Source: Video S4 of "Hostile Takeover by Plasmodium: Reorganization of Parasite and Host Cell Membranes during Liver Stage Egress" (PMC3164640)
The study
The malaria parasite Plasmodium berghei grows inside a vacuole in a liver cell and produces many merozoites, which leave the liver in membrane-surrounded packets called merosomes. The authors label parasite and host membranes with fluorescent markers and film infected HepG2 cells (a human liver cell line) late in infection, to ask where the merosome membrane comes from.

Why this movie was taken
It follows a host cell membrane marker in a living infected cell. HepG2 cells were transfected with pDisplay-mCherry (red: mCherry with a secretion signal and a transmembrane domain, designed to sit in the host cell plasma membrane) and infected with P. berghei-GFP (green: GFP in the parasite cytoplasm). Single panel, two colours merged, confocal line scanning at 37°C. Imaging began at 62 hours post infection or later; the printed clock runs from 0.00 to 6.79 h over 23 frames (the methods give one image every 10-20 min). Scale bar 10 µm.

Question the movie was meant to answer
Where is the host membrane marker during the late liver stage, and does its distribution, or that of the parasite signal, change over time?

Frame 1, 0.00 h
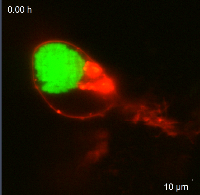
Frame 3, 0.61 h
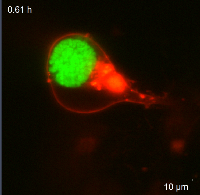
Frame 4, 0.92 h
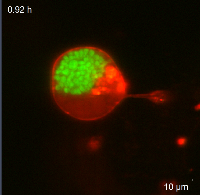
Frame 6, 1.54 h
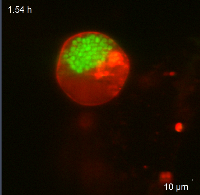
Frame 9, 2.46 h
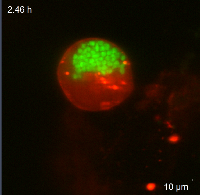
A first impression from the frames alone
Host marker turns diffuse and reaches the parasites within one frame interval, just after an internal organelle becomes a smooth round body. Frames: at 0.31-0.61 h the internal mCherry pool forms a smooth round body and the host space is dark. At 0.92 h that body is broken up, mCherry fills the host space evenly and forms a mesh between GFP bodies. Knowledge: pDisplay places mCherry on the lumenal/extracellular side of a membrane anchor, so even cytosolic signal needs both separation from the anchor and failure of an organelle membrane. Inference: a host organelle may swell and burst together with the PVM. mCherry resists acid and proteases, so the pool could be lysosomal rather than ER/Golgi; lysosomal leakage would release already cleaved mCherry, and proteases, into the cell. One shared trigger for host organelles and PVM is possible.

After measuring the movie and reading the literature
Host membrane marker floods one infected liver cell
In one filmed liver cell, a red marker that should stay on membranes or inside organelles filled the cell, including the space between malaria parasites, within one 18-minute frame interval, before most of the marker on the outer cell membrane had faded; where the spread marker came from was not tested.

The tests that would decide the mechanism could not be run: there is no organelle lumen marker, no vacuole marker in the same cell, no FRAP, no z-stack and only one cell (1 of 1).

What is seen is a sudden change. For three frames the cell has a thin red membrane, a bright internal pool and a dark interior. One frame later the interior is red. With the edge split into a diffuse part and a membrane line, the diffuse part goes from 18 to 78. The line goes from 60 to 57 per unit length, then 41 and 27, recovers to about 40 and falls to 11 by frame 14. The outline also shortens, so about a quarter of the in-plane membrane signal is lost at the step. Background is constant, the rim stays sharp and the fill persists. Red inside the parasite mass rises from 43 to 78. Its anticorrelation with the parasites strengthens, but was already there. Vacuole opening in this interval is therefore likely, not shown.

The round body is real: unsaturated green crosstalk shows it in frames 2 and 3 and not in frame 4. That it burst is not supported. It did not grow, it holds only about 7% of the diffuse gain on a sphere estimate, and the visible pool was as small in frame 1, before any spread, as in frame 4. Cell rounding may simply have moved it out of the plane.

The source of the diffuse marker is inferred by exclusion. The plasma membrane appears too dim and lost too little. The visible internal pool does not close the balance either, so part of the source must lie outside the plane. Marker set free from breached organelles and marker dispersed in unresolved vesicles remain open, and lysosome, Golgi and ER cannot be separated.

No other movie repeats this marker (0 of 5 can test it). Exp1-mCherry, a vacuole membrane protein, turns diffuse over about three frames in S1 and only weakly in S6. S5 is too dim.

The source paper prints the key frame in Fig. 5A, describes quick loss from the membrane and later patches, and suggests that apoptotic membrane breakdown may contribute. Its fading of the membrane signal agrees with mine. What is left as new is the order in this cell: diffuse marker first, most membrane loss after. Searches of open papers found no report of host lumenal content released at this step; two later papers were opened only by keyword.

The observation is confirmed for one cell. The organelle-burst reading is a hypothesis.

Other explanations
1. Unresolved vesicles of ER/Golgi, with mCherry still bound or lumenal, about 30%. For: the pool fragments and puncta follow; Exp1-mCherry, also a membrane protein, looks diffuse after breakdown. Against: smooth fill and entry into the parasite mass in one interval. Needs FRAP.
2. Plasma membrane marker shed or internalised, as the paper describes, about 10% as the step's main source. For: about 25% in-plane loss at the step and half the line lost within two more frames. Against: the line per unit length is 60 to 57 at the step and total membrane signal is too small.
3. Focus change or rounding: about 5% for the fill (rim sharp, fill persists), but about 50% for the round body's disappearance, since body and pool brightness already vary between frames 1 and 2.
4. Gain, display scaling, bleaching or crosstalk as cause of the fill: rejected (background constant; the line falls while the fill hardly does).
5. Phototoxic rupture of mCherry-loaded organelles as trigger: about 10%, overlapping the breach reading. The authors argue against photodamage for PVM breakdown, not for this marker.

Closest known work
PMC3164640 (opened, source; nearest): same movie. Same: marker leaves the membrane around PVM breakdown, Exp1-mCherry becomes cytosolic, host GFP enters the vacuole, mitochondria disintegrate. Left as new: in this one cell the diffuse phase precedes most membrane loss, so the membrane is not its main source; organelle release remains a hypothesis.
PMC5388802 (opened by keyword only): host membrane composition and actin link change after PVM rupture; keywords for Golgi, lysosome, ER and permeabilisation gave no passage on organelle leakage.
PMC8186485 (opened by keyword only): host Golgi fragments during the schizont stage; the passages returned do not describe release at egress.
PMC4364735 (abstract only): parasite phospholipase in PVM disruption. PMC13072298 (abstract only): host lysosomes fuse with the PVM. PMC11389378 (abstract only): a mycobacterial system permeabilises internal host membranes.

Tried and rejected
First green-red calibration was contaminated by outlines and text (negative slope), redone with binned medians. Fixed host boxes drift off the cell after frame 4. Late masks (frames 16, 18, 19) include neighbouring material. Swelling of the round body: no growth between frames 2 and 3. Pool loss as proof of release: rejected, because frame 1 was as low as frame 4. Mesh as proof of entry: weakened, because anticorrelation precedes the step. GFP leak from parasites: the rise in host green (11.5 to 16.8) is what red crosstalk predicts. My earlier wording that the membrane line stays for about three hours was too strong; it is about half gone two frames after the step, though noisy.

